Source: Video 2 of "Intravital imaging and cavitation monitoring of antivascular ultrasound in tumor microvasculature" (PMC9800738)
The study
The authors combine focused ultrasound with circulating gas microbubbles (Definity) and use intravital multiphoton microscopy to study what this does to small blood vessels of different types and sizes, at peak negative pressures of 1, 2 or 3 MPa. The animals are anaesthetised nude mice with a dorsal skinfold window chamber, some carrying tumours of human FaDu squamous carcinoma cells.

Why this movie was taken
It is a real-time example from tumour tissue at 3 MPa. Green is GFP in the FaDu tumour cells; red is 2 MDa TMR-dextran, a large dye injected into the blood to show the vessels. It is one optical plane, chosen 30-75 µm deep, about 1.1 s per frame, for about 5 min. Ultrasound (about 1 MHz, 5 ms pulses, one every 10 s, for 3 min) starts about 10 s into the recording, after microbubble injection. The clock is printed in the frames; scale bar 100 µm. Marks drawn by the authors may appear.

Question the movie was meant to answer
What, if anything, happens to the tumour vessels, the blood flow and the dye during and after the ultrasound exposure, when and where?

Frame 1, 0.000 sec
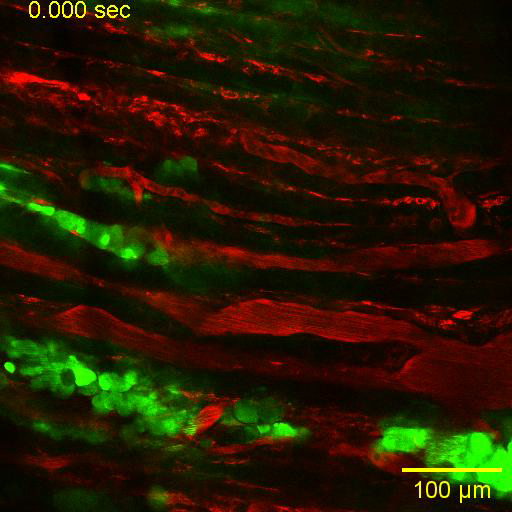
The tumour's blood supply is intact and, as far as one frame can show, still perfused before ultrasound begins. FaDu cells, marked by GFP, grow as cords and clusters of rounded cells beside the vessels, while the unlabelled parallel bands between them are probably host muscle or connective tissue. The 2 MDa dextran is too large to cross a sound endothelium readily, so it marks plasma. It fills smooth-edged vessels, from narrow branches to channels about 35 µm wide that join a broader trunk, probably a venule given its width and thin-looking wall. Fine streaks along these lumens fit dye-excluding red cells moving during the scan, though direction and speed cannot be read here.

Dextran is not confined to the vessels: bright grains and threads lie between them, especially in the upper tissue. These may be dye taken up by perivascular macrophages, earlier leakage from abnormal tumour vessels, or thin capillaries cut by the optical plane, so later leakage must be judged against this baseline.

Circulating microbubbles will expand and collapse in each pulse, loading the vessel wall from inside. The experiment asks whether endothelium and mural cells withstand this at 3 MPa, or whether vessels constrict, lose flow or release dextran, and which vessels do so.

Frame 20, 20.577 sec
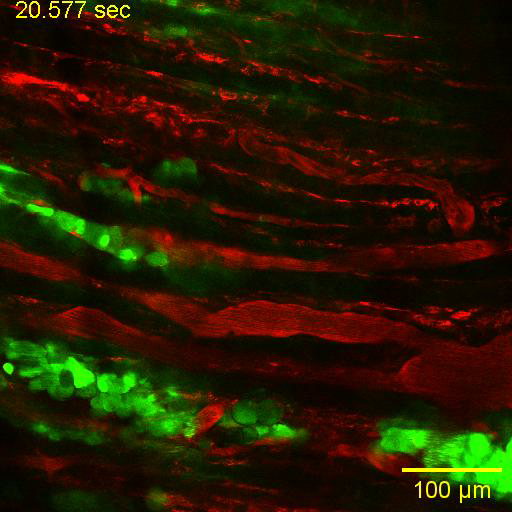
The tumour vessels come through the first 10 s of scheduled ultrasound without visible damage, and blood keeps flowing. The tissue does not move when a pulse is expected near 10-12 s, although two companion recordings at 2 and 3 MPa do jerk at about that time. Either this pulse did little here, or exposure began later than planned. The wide channels and the probable venule keep their calibre and smooth edges, so there is no sign yet of constriction. The 2 MDa dextran stays within these lumens, and no new cloud appears around the vessels or among the FaDu cells; the grains and threads between vessels match the baseline.

Fine streaks in the widest channel and the trunk change almost completely from one scan to the next and average out to a smooth lumen, as expected of dye-excluding red cells passing through. In the narrower winding vessel, dextran outlines a darker, streaked core, which fits red cells travelling centrally within a plasma sleeve, though a slight focus shift could contribute.

Microbubbles are too small and brief in their motion to follow here, so intact walls do not show that cavitation is absent. Any injury may need more pulses, or more time for dextran to escape.

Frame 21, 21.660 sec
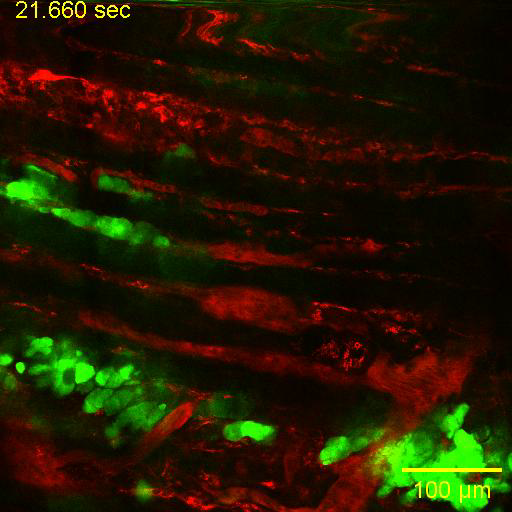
The tumour tissue jerks and deforms within about a second, close to when the second pulse is expected, so what follows is mainly movement rather than proven vessel injury. Threads near the top fold into S-shapes, which fits tissue moving while those lines were scanned. Lower down, FaDu clusters are displaced by unequal amounts and a different set of vessel segments is in view. The cause may be a twitch of the probable muscle bands, acoustic force on the tissue or bubble activity; the frames cannot separate these.

The winding vessel now appears only in pieces, one wide channel has shrunk to a spindle, and the trunk has an irregular edge and continues obliquely between FaDu cells. Tilt out of the optical plane explains this most simply, although constriction or compression remains possible. Where an oblique branch fades out beyond the FaDu cords, a dextran haze about 60 µm wide appears and the local dextran signal roughly doubles. No wall bounds it, so leakage from that branch is possible, but a fainter patch was already there and a deeper vessel brought into view could look similar. The dark oval holding dextran grains beside the trunk could be tissue brought into focus. Lasting injury must be judged once the tissue settles.

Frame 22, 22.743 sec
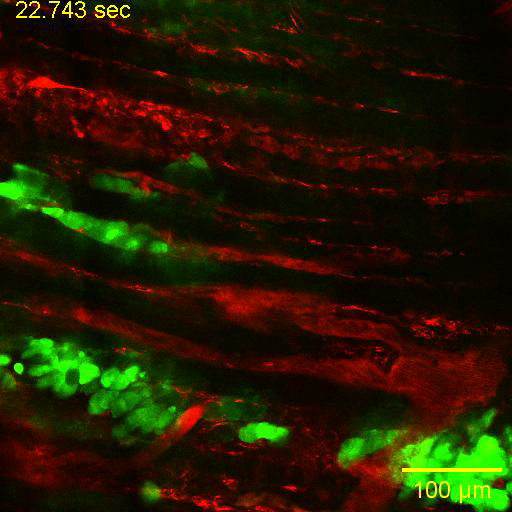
The tissue is relaxing from the jerk, and the vessels come back into view as connected tubes, so tilt out of the optical plane explains the previous second better than constriction or rupture. The channel that had shrunk to a spindle again joins its neighbour at the trunk, too fast a recovery for a contracted vessel to relax. It does not look as it did before the pulse, however: its far part is a soft, ragged patch of dextran without a smooth wall or fine streaks, which could mean wall injury and disturbed flow, or a still-tilted plane. The trunk's ragged upper edge has largely smoothed out, and the folded threads near the top lie nearly straight, as expected once rapid motion slows.

Recovery is uneven: FaDu clusters near the trunk shift about 14-18 µm back along the vessels, while those at the far end hardly move along them, so the tissue is stretching, not only sliding. The grain-filled dark oval now appears as a wedge in the vessel fork, which supports it being tissue between the channels.

Fine streaks in the trunk suggest blood still moves there. Its upper far border is soft, but with the focal plane still changing this is not evidence of leakage.

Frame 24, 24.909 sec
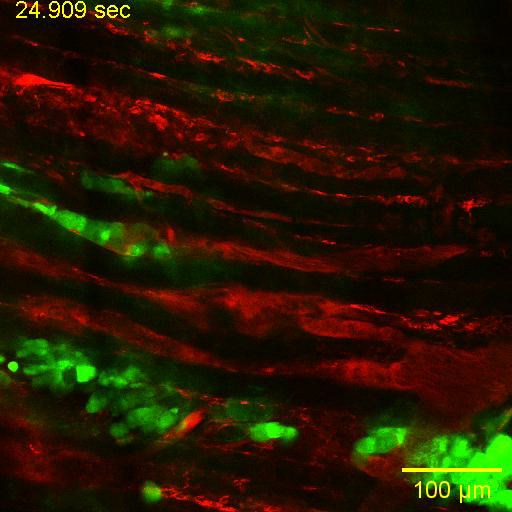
The tumour tissue is still recovering from the jerk, and it lengthens along the vessel axis. FaDu cells beside the trunk move about 14 µm along that axis in one direction, while the FaDu cord toward the opposite end moves about 7 µm the other way. Such lengthening fits the probable muscle bands relaxing after a twitch, although passive elastic recoil after an acoustic push would look similar.

Blood flow fails first in the wide upper channel that feeds the trunk. Where streaks ran along a smooth lumen before the pulse, dextran is now blotchy around rounded dark gaps, and this pattern begins to hold from scan to scan, as expected when red cells stop and clump. The trunk still shows fine streaks, so blood there is still moving.

The winding vessel and the channel beyond the FaDu cord regain longer continuous lumens, which argues against rupture or blockage there. The grain-filled wedge in the fork fades, as does the trunk's branch between FaDu cells, probably because both leave the optical plane. The lower channel tapers to a thin line before widening near the trunk, which could be tilt or early local constriction. No spreading dextran cloud shows leakage at the trunk.

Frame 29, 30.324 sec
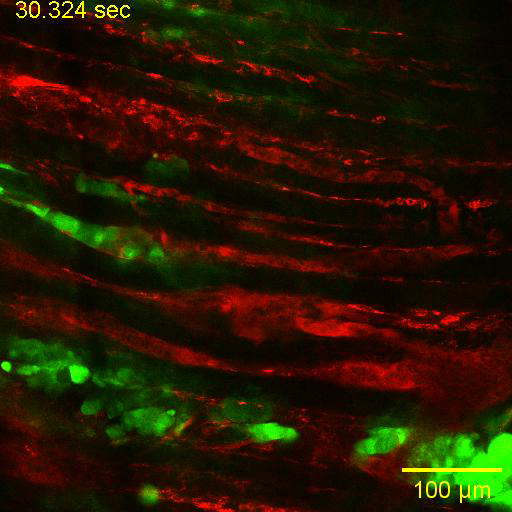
Blood has stopped, or almost stopped, in the wide upper channel feeding the trunk, within about 5-9 s of the jerk. Its dextran keeps nearly the same blotchy pattern of dark, cell-sized gaps from scan to scan, whereas before the jerk its streaks changed every time. A frozen pattern of this kind fits packed, motionless red cells with plasma between them, and focus drift alone would not freeze the streaks of flowing blood. The trunk is different: its texture still changes between scans while its streaks fade and it dims beside the brightening channel mouths, so blood there is probably slowing, not yet still.

The tissue settles by slow creep, which looks more like viscoelastic recovery or late muscle relaxation than a new twitch. The FaDu cord farther from the trunk drifts another 6 µm away from it while cells beside it hardly move. The winding vessel regains its hooked end, now mottled, as further evidence against rupture there.

The lower channel's thin neck persists, and the channel beyond the FaDu cord looks narrower and patchier; constriction remains possible. The haze beyond the oblique branch fades only partly and stays well above its level before the jerk, so a small leak there is also possible.

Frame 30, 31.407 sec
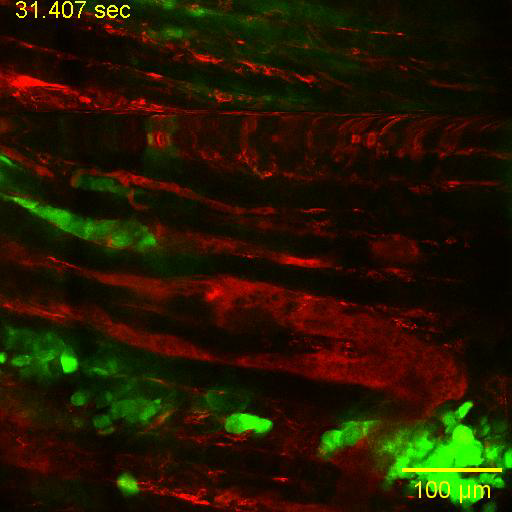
The tumour tissue jerks again about 10 s after the previous jerk, matching the pulse interval and strongly suggesting that ultrasound triggers it. Because the plane is scanned line by line, tissue above a sharp break is unmoved, while vessels just below it smear into curved trails for roughly a tenth of a second, far longer than a 5 ms pulse.

FaDu cells beside the trunk shift about 36 µm along the vessels, those midway about 24 µm, and those at the far end only about 10 µm, so the tissue shortens, reversing the earlier creep. This favours a twitch of the probable muscle bands, though an acoustic push with slow recoil remains possible.

The lower channel's thin neck is now a wide, continuous lumen, so tilt explains it better than constriction. The jerk does not restart the blood: the upper channel is still mottled with dark spots, and the trunk has now lost its fine streaks as well and looks grainy, which fits slowed or stalled red cells. The winding vessel has mostly left the plane. The trunk's blunt, smooth end probably marks where it turns out of plane; no dextran cloud spreads from it.

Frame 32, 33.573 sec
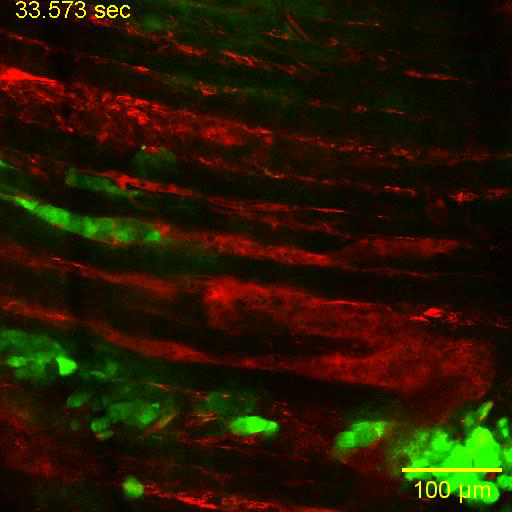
The tumour tissue is recoiling from the pulse as it did after the previous one: most of the movement comes in the first second, then it slows. FaDu cells beside the trunk move about 15 µm back along the vessels, those midway about 6 µm, and those at the far end hardly at all. Repeated shortening and slower re-lengthening fits a muscle twitch set off by each pulse, though passive elastic recoil remains possible.

Within that first second, the channel beyond the FaDu cord rejoins what had looked like an isolated oval of dextran, so neither rupture nor blockage explains that gap. The trunk still holds dextran up to a rounded end, with no cloud spreading beyond it. The grains beside its upper wall brighten but were already there, so they probably came into focus rather than marking a leak.

Flow is less certain. The channel above the fork shows small round dark spots, probably blood cells, rather than streaks, which suggests slow or stalled blood, but individual cells cannot be tracked.

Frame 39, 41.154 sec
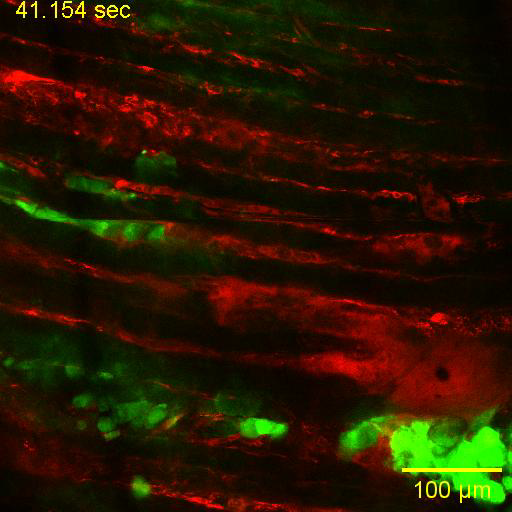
The trunk changes abruptly at about the fourth pulse, and this is the first event that tissue recoil alone may not explain. During the preceding seconds its interior dims and looks grainy, meeting the brighter channel mouths at a boundary that barely moves. This fits red cells packed in slow or stalled blood, although changing depth could contribute.

A new scan break dates the next pulse. Within the following fraction of a second, dextran evenly fills the trunk region and spreads past its former rounded end, while FaDu cells midway along shift only about 5-10 µm. The pulse may have flushed or mixed plasma through the lumen, or torn the wall and released dye; a new optical plane also remains possible, since the neighbouring FaDu cluster changes shape too. Persistence and further spread would favour leakage.

Inside the dextran sits a sharp, round, dye-free body about 14 µm across, possibly a gas bubble from merged microbubbles, or a cell.

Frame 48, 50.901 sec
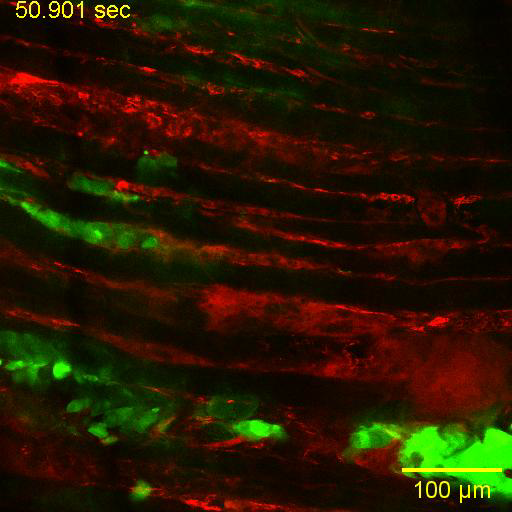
The dextran released or redistributed around the trunk by the fourth pulse persists for nearly 10 s, which makes a torn wall more likely than a brief flush of plasma, though not proven. In a chick membrane model at similar pressures, microbubbles driven through vessel walls left holes that leaked red cells (PMC10945333). The pool remains broad and soft-edged and reaches the FaDu cluster, with no clear vessel wall around it. It dims by under a tenth and does not visibly advance, so any escape was probably abrupt, not a continuing strong leak.

Flow also appears absent: a dark oval in the upper channel holds its place for about 7 s, the mottling around it keeps its pattern, and the lumens show no moving streaks.

The round dye-free body shrinks in place to a dim spot about 5 µm across within a second and is gone by the next scan. A collapsing or dissolving gas bubble fits, but so does a cell leaving the plane. The grain-ringed dark gap in the fork lies about 80 µm away, and is probably the earlier tissue wedge returning.

FaDu cells beside the trunk recoil about 10-14 µm within a second, then creep back by about 4 µm.

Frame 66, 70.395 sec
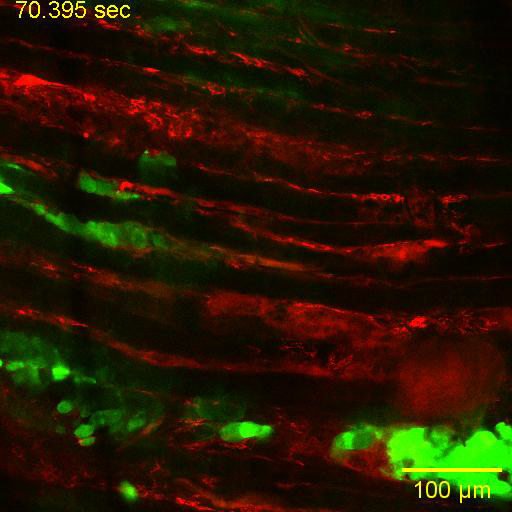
The blood in the injured region now looks largely stalled, and the dextran pool stays trapped rather than growing. In the upper channel of the fork, the mottled dark gaps keep nearly the same pattern for about 20 s, moving mainly with the tissue, and no streaks cross them.

The pool shifts about 15 µm along the vessels with the neighbouring FaDu cells and does not invade the dark band between them. It looks rounder, roughly 100 µm long with a faint curved far edge. This fits dye that escaped abruptly and then lost the flow driving it, since 2 MDa dextran diffuses slowly through tissue. A bulging or tilted vessel segment remains possible.

The tissue no longer jerks strongly at the expected pulses. Instead it trembles irregularly, with FaDu cells along the lower margin stepping back and forth by 1-4 µm between scans until about 68 s, then calming. Because this trembling is not tied to single pulses, it may be muscle fasciculation or disturbed breathing. Fewer microbubbles arriving through stalled vessels could explain the smaller jerks. Beneath the trembling, FaDu cells beside the pool creep steadily one way while the upper FaDu cord slides about 10 µm the opposite way, so tissue layers are shearing.

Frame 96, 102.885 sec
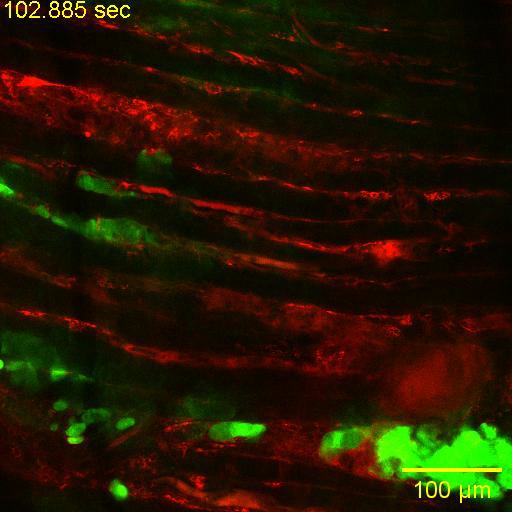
The injured region stays largely stagnant, and the dextran pool reorganises internally instead of expanding. The pool remains about 100-110 µm across and shifts roughly 11-14 µm with the FaDu cluster, but from about 86 s a dim curved band separates its brighter core from an outer rim. Layering like this fits a confined sac, such as a swollen vessel segment or a walled-off haematoma, with dye-excluding blood cells or early clot between dye layers. It makes freely spreading leakage less likely than I suggested, though a tilted vessel wall could look similar.

The grain-filled gap in the fork gradually fills with dim dextran haze, so the two channels lose their separation. Slow seepage could do this, but so could the continuing change of plane, which probably also shortens the nearby bright spindle into a compact spot.

The upper channel remains mottled without clear flow streaks. FaDu cells beside the pool keep creeping the same way across expected pulses, without a large reset, so the weaker mechanical response persists.

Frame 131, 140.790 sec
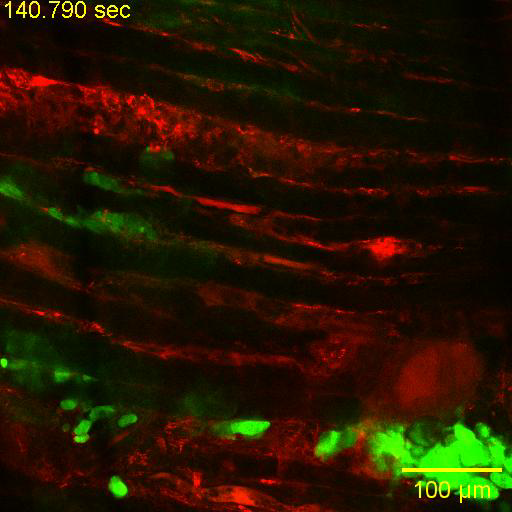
The dextran pool stays confined while several more pulses should have been delivered, which fits a sac or sealed-off bleed with little inflow better than an active leak. Its outer edge does not advance and becomes clearer, and the dim curved band sharpens into a division between the core and an outer dye compartment. Unmixed layers that last this long point to almost no flow inside. Packed red cells or early clot could form the band, but a vessel wall or fold could too.

Elsewhere dextran becomes more prominent. Along the lower margin, among and below the separate FaDu cells, its mean signal rises by about a quarter, with more grains, threads and a broad vessel segment, and the grain-rich band in the upper tissue also brightens slightly. Slow escape of dye or uptake by phagocytes could contribute, but the FaDu cells change in section over the same time, so depth drift is at least part of the cause.

FaDu cells at the far end creep about 7 µm toward the pool, while a small group beside it moves about 4-6 µm the other way, so the tissue is still deforming slowly. Dimmer, rounded cells appear in the main cluster, more probably through drift than tumour-cell damage.

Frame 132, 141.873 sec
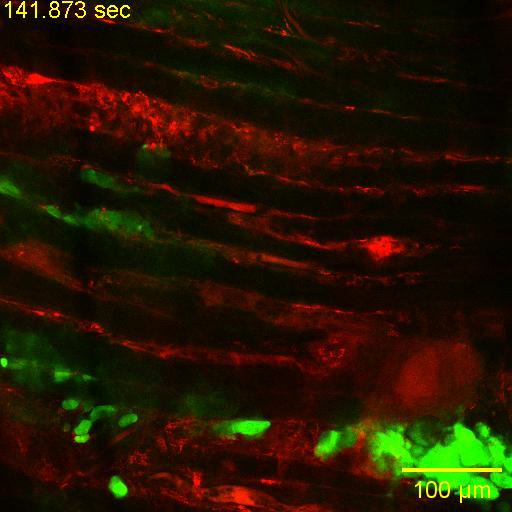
The tissue still makes a small, abrupt movement near the expected time of the next pulse, so the mechanical response to ultrasound is probably weakened rather than lost. Within about a second, the grain-rich dextran band in the upper tissue moves roughly 4-7 µm and the FaDu cords beneath it only a few micrometres, while FaDu cells beside the pool and along the lower margin hardly move. This graded sliding shears neighbouring layers and is far smaller than the roughly 36 µm jerk at 31 s. A weak muscle twitch, fewer microbubbles or tissue already stretched could explain the difference; one step cannot separate them.

The mottling in the upper band shifts almost as one pattern, so the pulse neither flushes nor rearranges its dye. That band held grains between fibres from the start, so its stillness says little about blood flow. The pool keeps its outer edge, while its dim internal band looks a little broader, probably from a slight change in plane. No new dextran cloud appears.

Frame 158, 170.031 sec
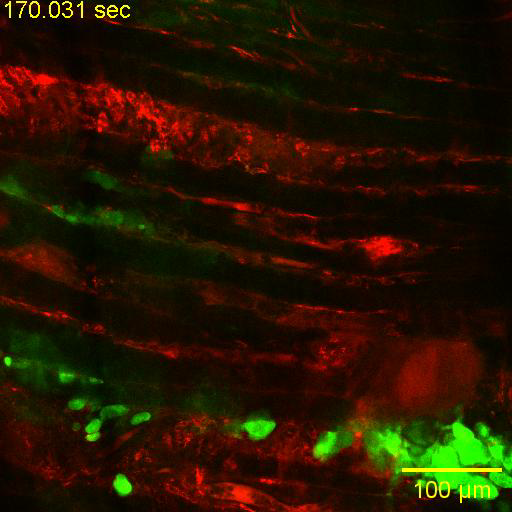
The injured region remains stagnant while the tissue slowly shortens along the vessels. FaDu cells at the far end creep about 3-12 µm toward the pool, while those beside it hardly move. No reset appears near the expected pulses, so this looks like slow viscoelastic creep or sustained muscle shortening. A separate elongated FaDu cell becomes more compact, probably because the plane cuts it differently.

The dextran pool keeps its outer edge and size, so it still behaves as a confined compartment. Its internal dim band fades, and the core now almost meets the rim; slow mixing or a changing plane could each blur it.

The grain-rich dextran band in the upper tissue brightens by nearly a tenth and shows rounded dye-bright bodies and dark gaps farther along its length. Dye seeping between fibres or taken up by resident cells would look like this, and so would a plane moving deeper into a band already full of dye. A thin vessel nearer the FaDu cords becomes dimmer and more broken at the same time, so depth drift explains these opposite changes better than returning flow or constriction.

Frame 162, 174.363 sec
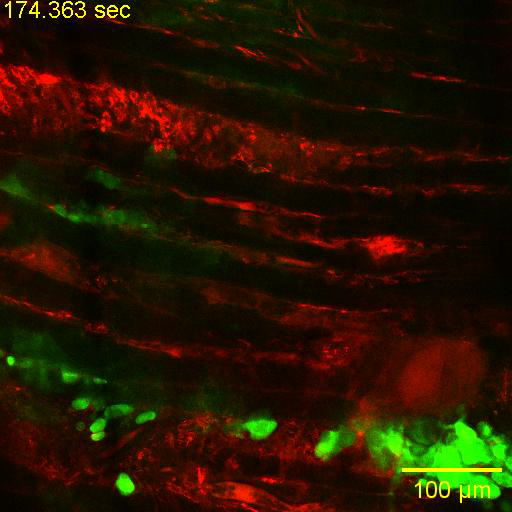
The tumour tissue still answers the ultrasound, and near the expected pulse at about 171 s it gives its strongest jerk since the fourth pulse, after two expected pulses with no visible response. The response is therefore intermittent, not simply fading. The pool, the upper dextran band, the FaDu cords and the cells along the lower margin all move about 5-7 µm along the vessels, almost as one block, then mostly recoil within two to three seconds. They move the opposite way from the jerk at 31 s, and with little shortening, so a push on the whole tissue or a twitch outside the field fits better than local muscle shortening. A few microbubbles reaching the region only now and then could explain the skipped pulses, but cannot be tested here.

The movement neither restores flow nor reopens the injury. No streaks of passing cells appear. The pool keeps its size and shifts as a body, with no new dextran around it or among the FaDu cells. A faint boundary still separates its core from the outer compartment, so the dye has not fully mixed and the contents are probably still nearly static, whether held by a vessel wall, packed cells or early clot.

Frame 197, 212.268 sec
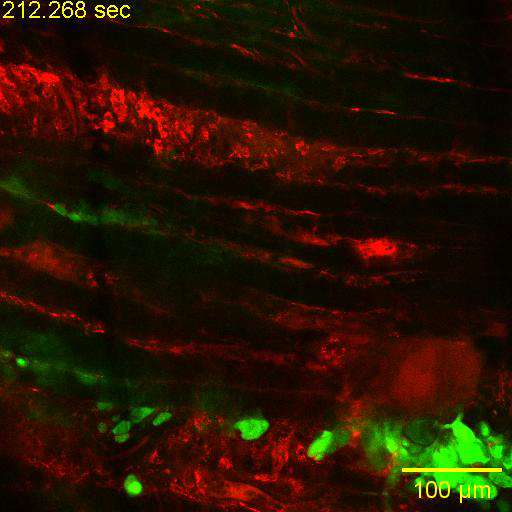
The tumour tissue keeps shortening along the vessels, and this continues after the 3 min exposure should have ended, near 190 s. FaDu cells at the far end creep about 6-20 µm toward the pool, fairly steadily and without pulse-timed steps, while the separate FaDu cell between them moves about 9 µm the opposite way and the pool itself only 2-3 µm. Slow viscoelastic creep or sustained contraction of the probable muscle bands fits better than direct pushing by each pulse. A movement of about 1 µm near 209 s falls after the expected end and off the pulse rhythm, so the animal or chamber can also shift the tissue slightly.

Ending ultrasound brings no visible return of flow: no lumen regains streaks of passing cells. The pool keeps its size and its brighter core, so it neither clears nor spreads.

Dextran grains and patches become more prominent along the lower margin and in the upper band, where signal rises by nearly a tenth, but the neighbouring vessel dims and several FaDu cells fade or shrink in section. Depth drift explains these together; slow seepage cannot be excluded.

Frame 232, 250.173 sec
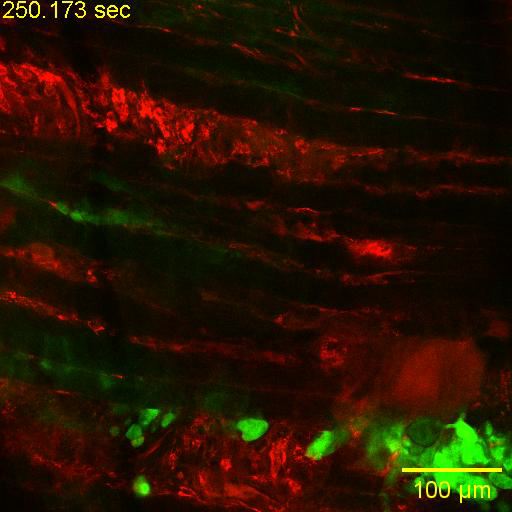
The injured region shows no recovery about a minute after ultrasound should have ended. The dextran pool keeps its size and faint core, neither washing out nor spreading, as expected of large dye held with little flow.

The upper dextran band stays frozen, and it now shows ragged margins and fine curved strands at one end. Dye lodged between connective-tissue fibres and in rounded cells, by leakage or from the baseline deposits, fits this texture better than blood in a channel, and its stillness alone does not prove stopped flow.

Far-end FaDu cells creep steadily another 8-10 µm toward the pool, while cells nearer it barely move. Shortening without pulses supports slow viscoelastic creep or sustained contraction.

One small GFP-bright cell fades gradually while a thin dextran streak emerges nearby, and several thin vessel segments dim. Continuing depth drift explains these better than cell death, new leakage or constriction.

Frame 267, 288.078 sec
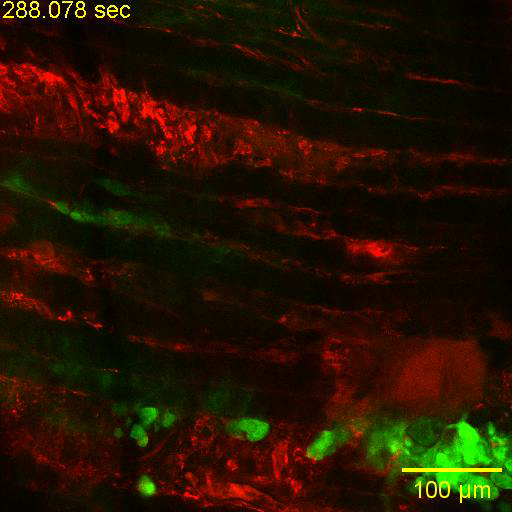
The tumour tissue is coming to rest while the injured region stays unrecovered, nearly 100 s after ultrasound should have ended. FaDu cells at the far end now creep only about 0-5 µm, against 8-12 µm over the previous interval of similar length, and the main cluster barely moves. This decay favours passive viscoelastic settling over sustained muscle contraction, though a contraction reaching its limit would look similar.

The dextran pool keeps its outline and neither washes out nor visibly advances, with only a faint internal line left, so its contents still behave like dye held with little inflow. The upper dextran band stays frozen in pattern.

Beside the pool, a dextran strand running from the grain ring toward the FaDu cells gradually becomes more distinct. Slow seepage along the tissue could do this, but FaDu cells also change in section: one gains a notch and a dim neighbour, and an elongated group grows clearer. Residual depth drift is therefore the simpler explanation, and delayed leakage remains unproven.

